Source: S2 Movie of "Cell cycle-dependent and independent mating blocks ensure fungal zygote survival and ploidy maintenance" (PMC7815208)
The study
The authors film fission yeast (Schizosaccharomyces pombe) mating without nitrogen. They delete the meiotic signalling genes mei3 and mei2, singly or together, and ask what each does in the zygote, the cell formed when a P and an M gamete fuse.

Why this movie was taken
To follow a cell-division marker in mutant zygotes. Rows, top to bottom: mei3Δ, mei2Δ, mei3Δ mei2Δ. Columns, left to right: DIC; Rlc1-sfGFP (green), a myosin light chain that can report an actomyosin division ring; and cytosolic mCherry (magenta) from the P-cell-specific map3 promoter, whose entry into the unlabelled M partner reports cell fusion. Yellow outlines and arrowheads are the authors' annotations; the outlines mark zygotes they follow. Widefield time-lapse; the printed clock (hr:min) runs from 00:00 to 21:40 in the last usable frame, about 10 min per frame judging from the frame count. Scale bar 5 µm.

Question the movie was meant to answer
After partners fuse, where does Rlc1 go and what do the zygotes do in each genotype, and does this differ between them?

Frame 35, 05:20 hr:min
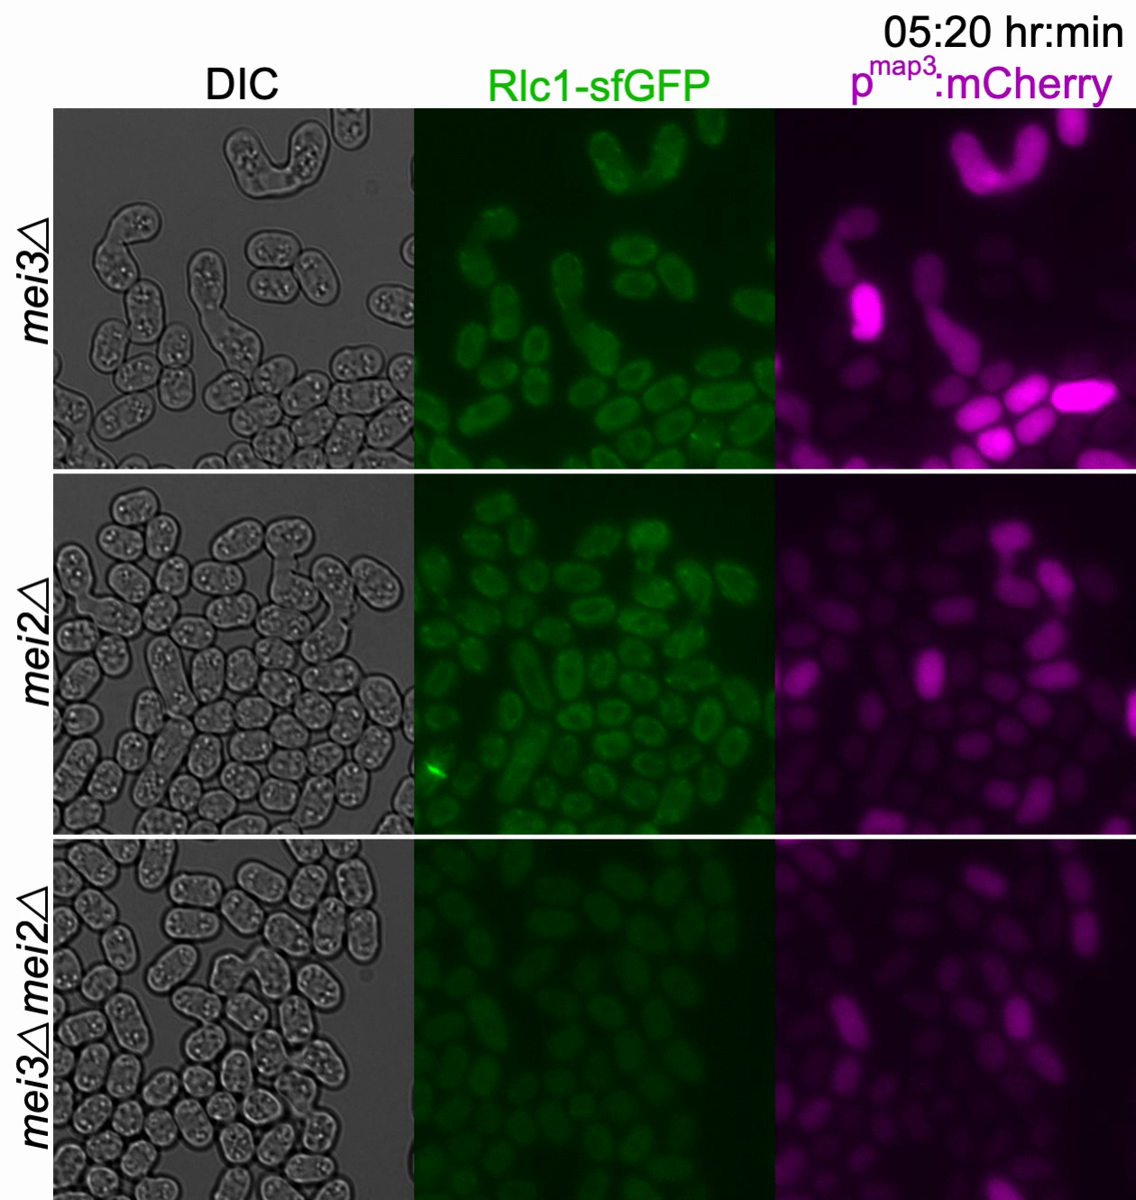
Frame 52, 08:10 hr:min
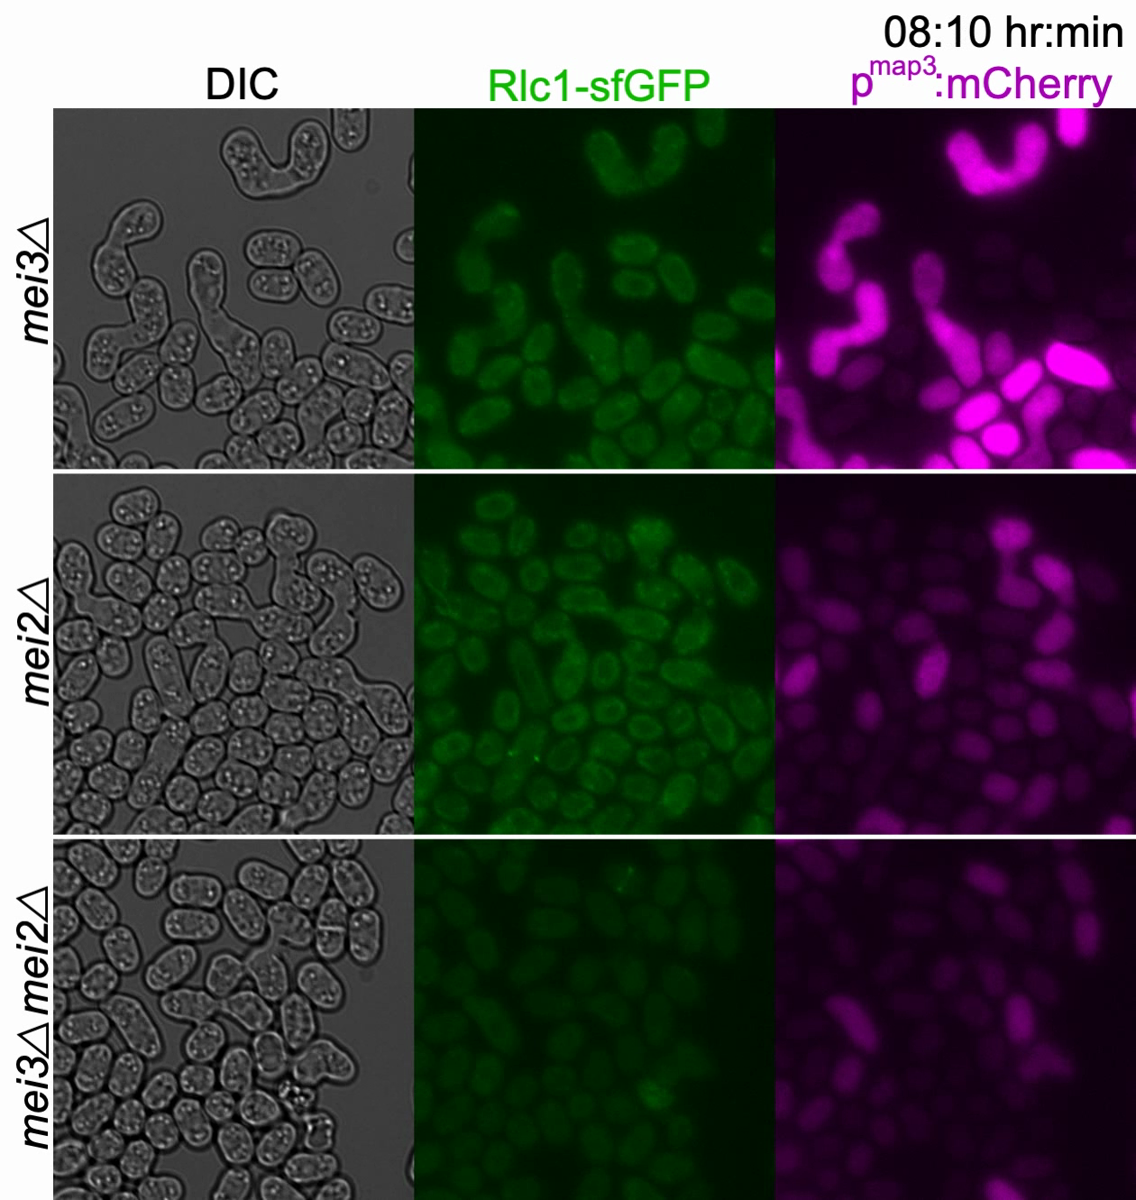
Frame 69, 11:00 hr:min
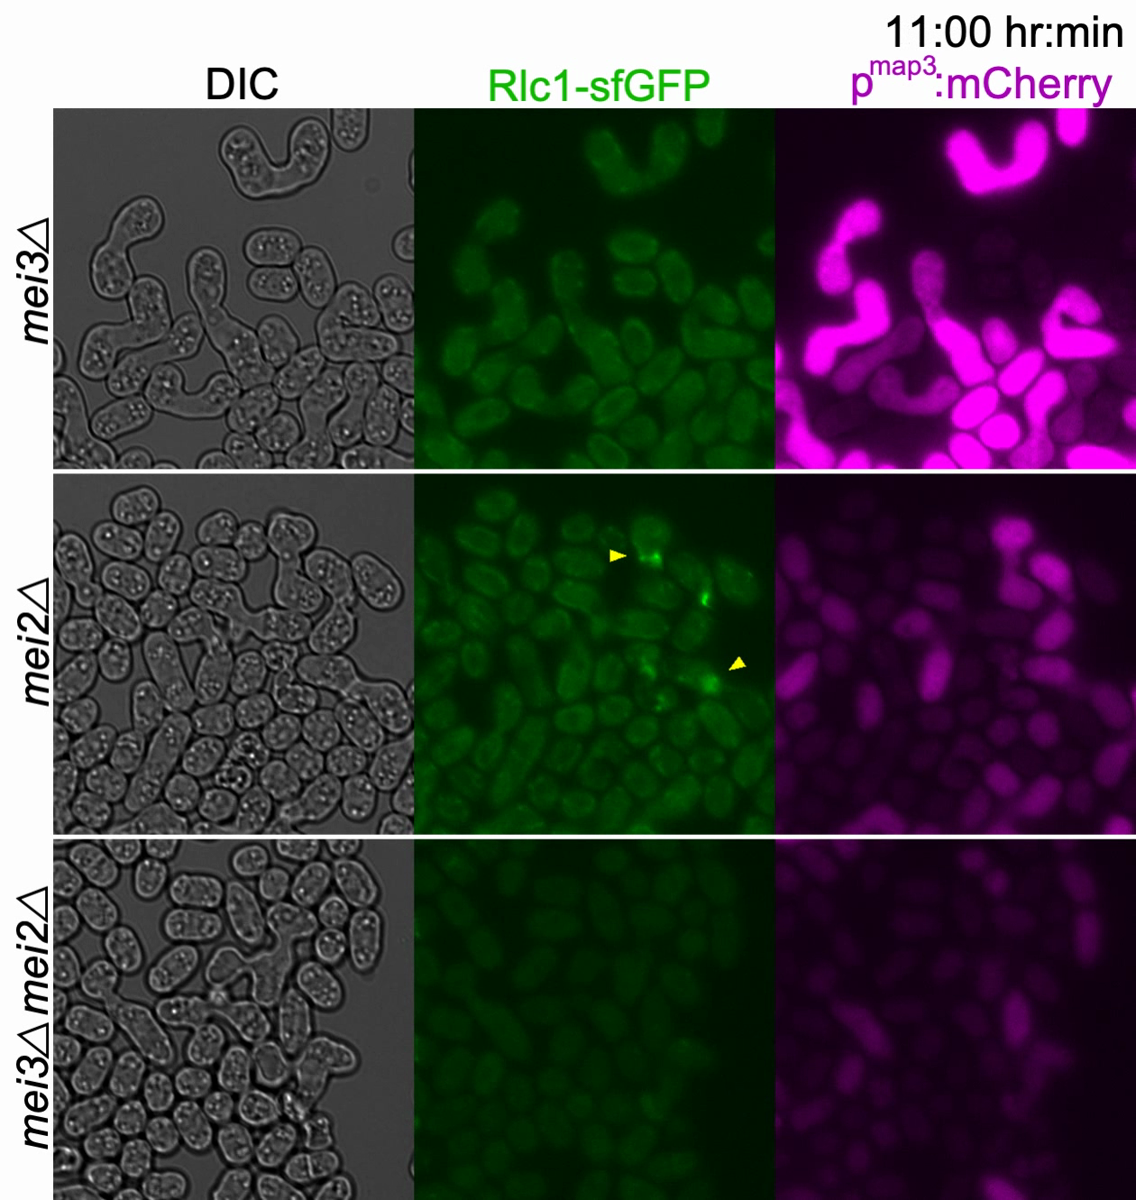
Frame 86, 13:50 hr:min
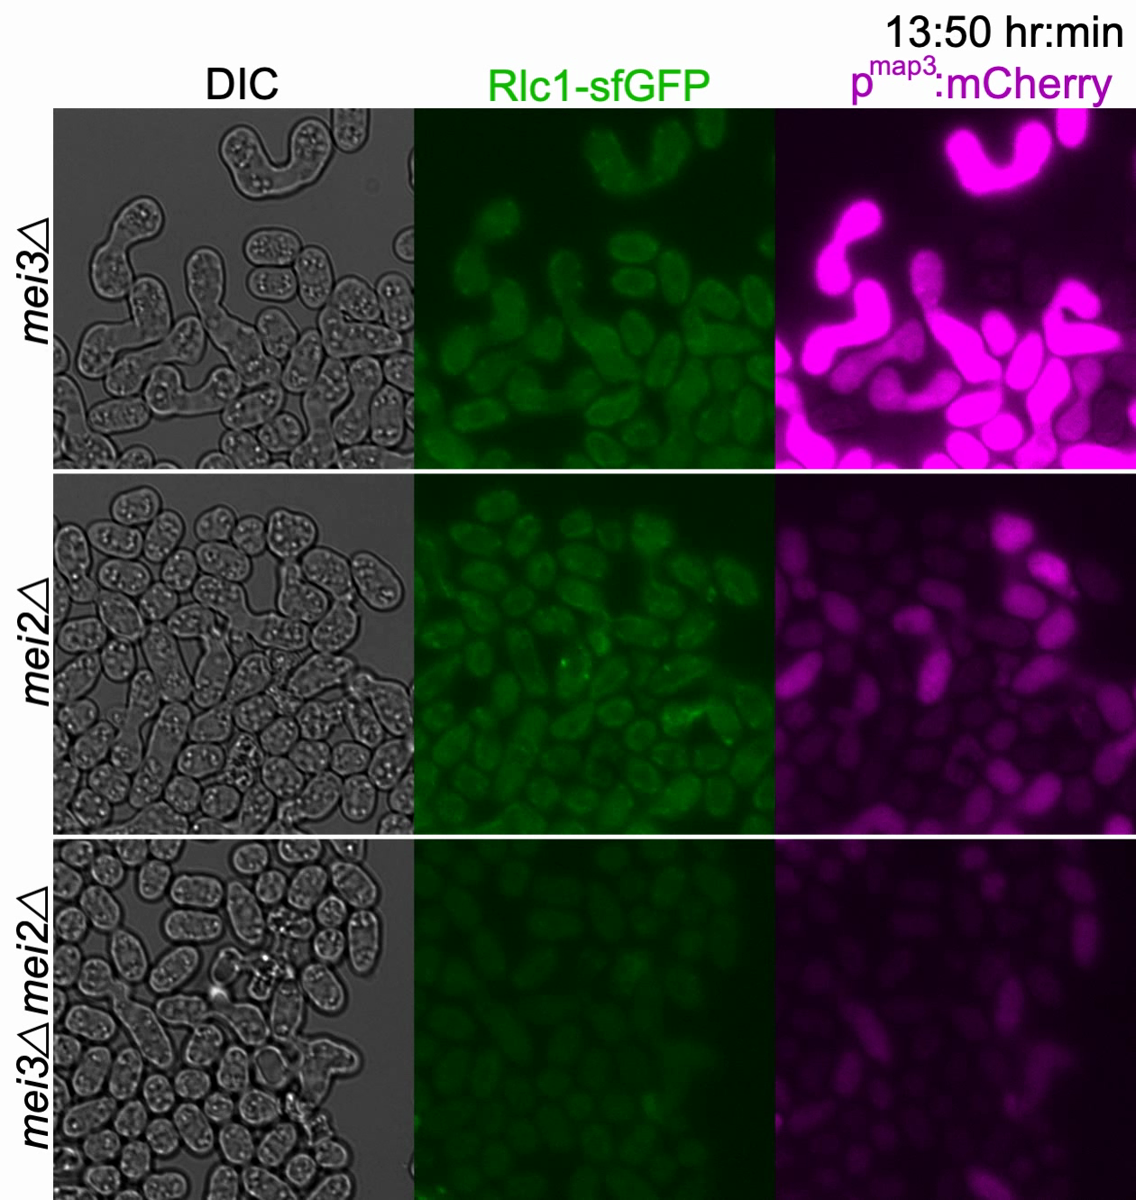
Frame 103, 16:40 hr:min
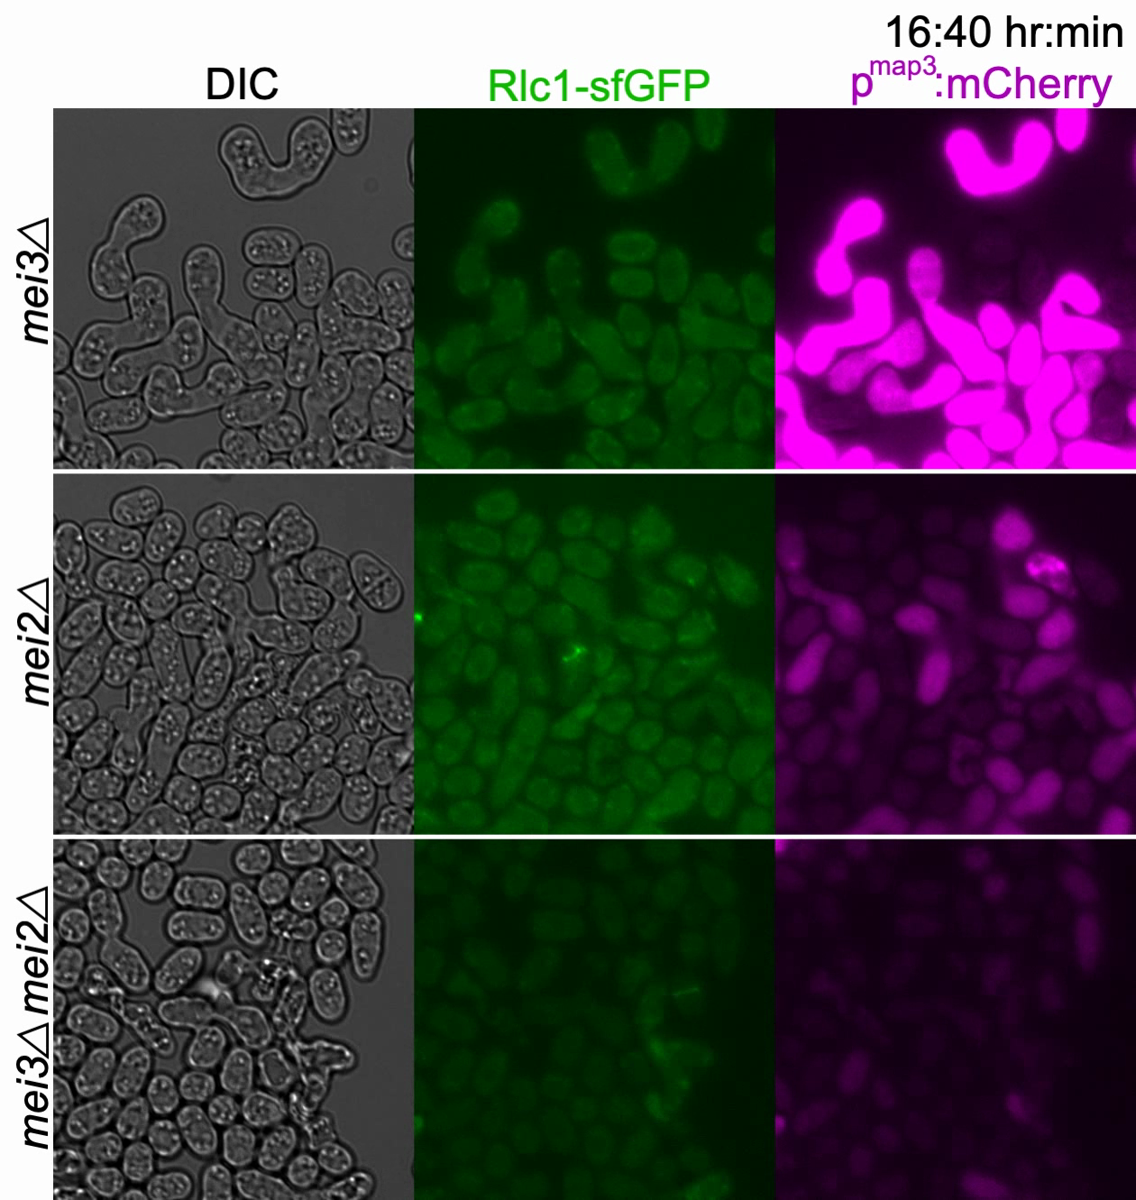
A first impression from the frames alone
Zygotes lacking both genes resume mating growth and take up cytoplasm from another gamete. Seen: the V-shaped zygote sends an outgrowth to a third cell by about 07:50 and later looks continuous with it. A second zygote gains mCherry near 13:20 while the adjoining P cell dims by a similar amount. Inference: blocks to refertilisation are missing in this genotype. The paired gain and loss makes true fusion likely in the second case; the first rests on DIC shape and shared collapse. Whether one gene alone restores the block cannot be judged from so few events.

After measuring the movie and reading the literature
Double-mutant yeast zygotes mate a second time
A fertilised yeast cell lacking two meiosis genes keeps growing like a gamete and fuses with a second mate, abruptly taking up some of its red protein, which the source paper already reports for about 13% of such zygotes.

Tests first. Second-fusion claims need transfer of the third cell's contents, a continuous outline, and a second nucleus. Transfer is seen in 1 of 2 zygotes and not in the other. Nuclear entry cannot be tested here. One genotype per row and two zygotes cannot show cause, nor whether one gene restores the block.

In fission yeast a zygote normally stops behaving like a gamete. In the mei3Δ mei2Δ row two zygotes do not stop. The clearer one forms in view: between frames 22 and 24 a P cell dims 74->46 and its M partner brightens 19->36. This first fusion serves as a positive control for the measurement. The zygote then grows a projection. At frame 83 (13:20) a second P cell dims 64->52 in one frame while the zygote brightens 37->45. Integrated steps are -16.5 and +10.5 thousand, against an SD of 1.2-1.5 and a maximum of 3.2 at other times; a reference cell stays level. A neck is visible afterwards, and all parts lose signal together at frame 103. Against a free mixing of contents, the gain is 64-75% of the loss, and the halves still differ at frame 101, 58 and 41. A narrow neck or thickness difference may explain this; neither was tested.

The V-shaped zygote reaches a third cell near frames 44-46 and shares a broad outline with it from frame 58. No mCherry step accompanies this, though the levels were too close to reveal one. All three parts lyse at frames 77-78 while an adjoining cell stays intact. Fusion is likely but inferred, as the first reader said.

Projections recur in mei3Δ mei2Δ cells in S1, S11 and S5; one apparent joining is seen in S11. Marker transfer was not shown in any other movie. Five sampled frames of wild type in S8 show no such event.

The source paper reports the phenotype outright. Fig 1B gives refertilisation rates of 0% in wild type, 1.31% in mei3Δ, 5.94% in mei2Δ and 12.93% in the double mutant, and the text credits an earlier study. Lysis is attributed to renewed, Fus1-dependent fusion attempts. These counts, not this movie, show that each gene contributes.

One residue: the old M lobe dims, turns smooth and gains no mCherry at frame 83. One measured cell and no marker for nucleus or vacuole leave this open; vacuole filling is simplest.

Verdict: the observation holds, cytoplasmic fusion is supported in one zygote and inferred in the other, and the phenomenon is published.

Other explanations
1. Overlap, focus or display change. Marked case about 3%. For: gain smaller than loss. Against: opposite steps in touching cells in one frame, reference cell flat.
2. Contact without fusion, then joint lysis. Marked case about 2%; V zygote about 20%. For: no mCherry step in the V zygote, and I have no clean control showing that joint lysis requires fusion. Against: continuous outline over frames 58-76 and loss in the same frames.
3. First fertilisation mistaken for a second. Under 1% for the marked case, as the first paired step is at frames 22-24; for the V zygote the first fusion rests on DIC.
4. Only part of the zygote refertilises because the neck to the M lobe had closed (compatible with fusion). For: lobe dims 37->23 over frames 34-50 and gains nothing at 83. Against: it loses signal with the rest at 103; a vacuole-filled lobe explains the same data.

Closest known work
PMC7815208 (source; opened): same genotype and same phenotype, counted in over 300 zygotes by DIC. Left over: paired mCherry exchange in one zygote, which is a confirmation, not a new finding. Vjestica et al. 2018, Nature 560:397 (ref 4): not opened, not found in PMC; cited by the source as having reported that mei3Δ and mei2Δ zygotes, and more so the double mutant, mate with a third gamete. PMC13342872 (opened at passages only): cites both; nothing on refertilisation found beyond references.

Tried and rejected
MCherry step between V zygote and third cell: none found; brightness too alike to decide. Lower-left pair as a control for joint lysis without fusion: both lose signal at frame 89 while unequal (22 and 47), but its P cell had dropped earlier, near frame 60, so it may already have fused; it serves neither side. M-lobe signal moving into the zygote at frames 34-50: lobe 43.7->29.3, zygote with projection 81.6->89.8 thousand, only partly matched and the boxes blur into each other.

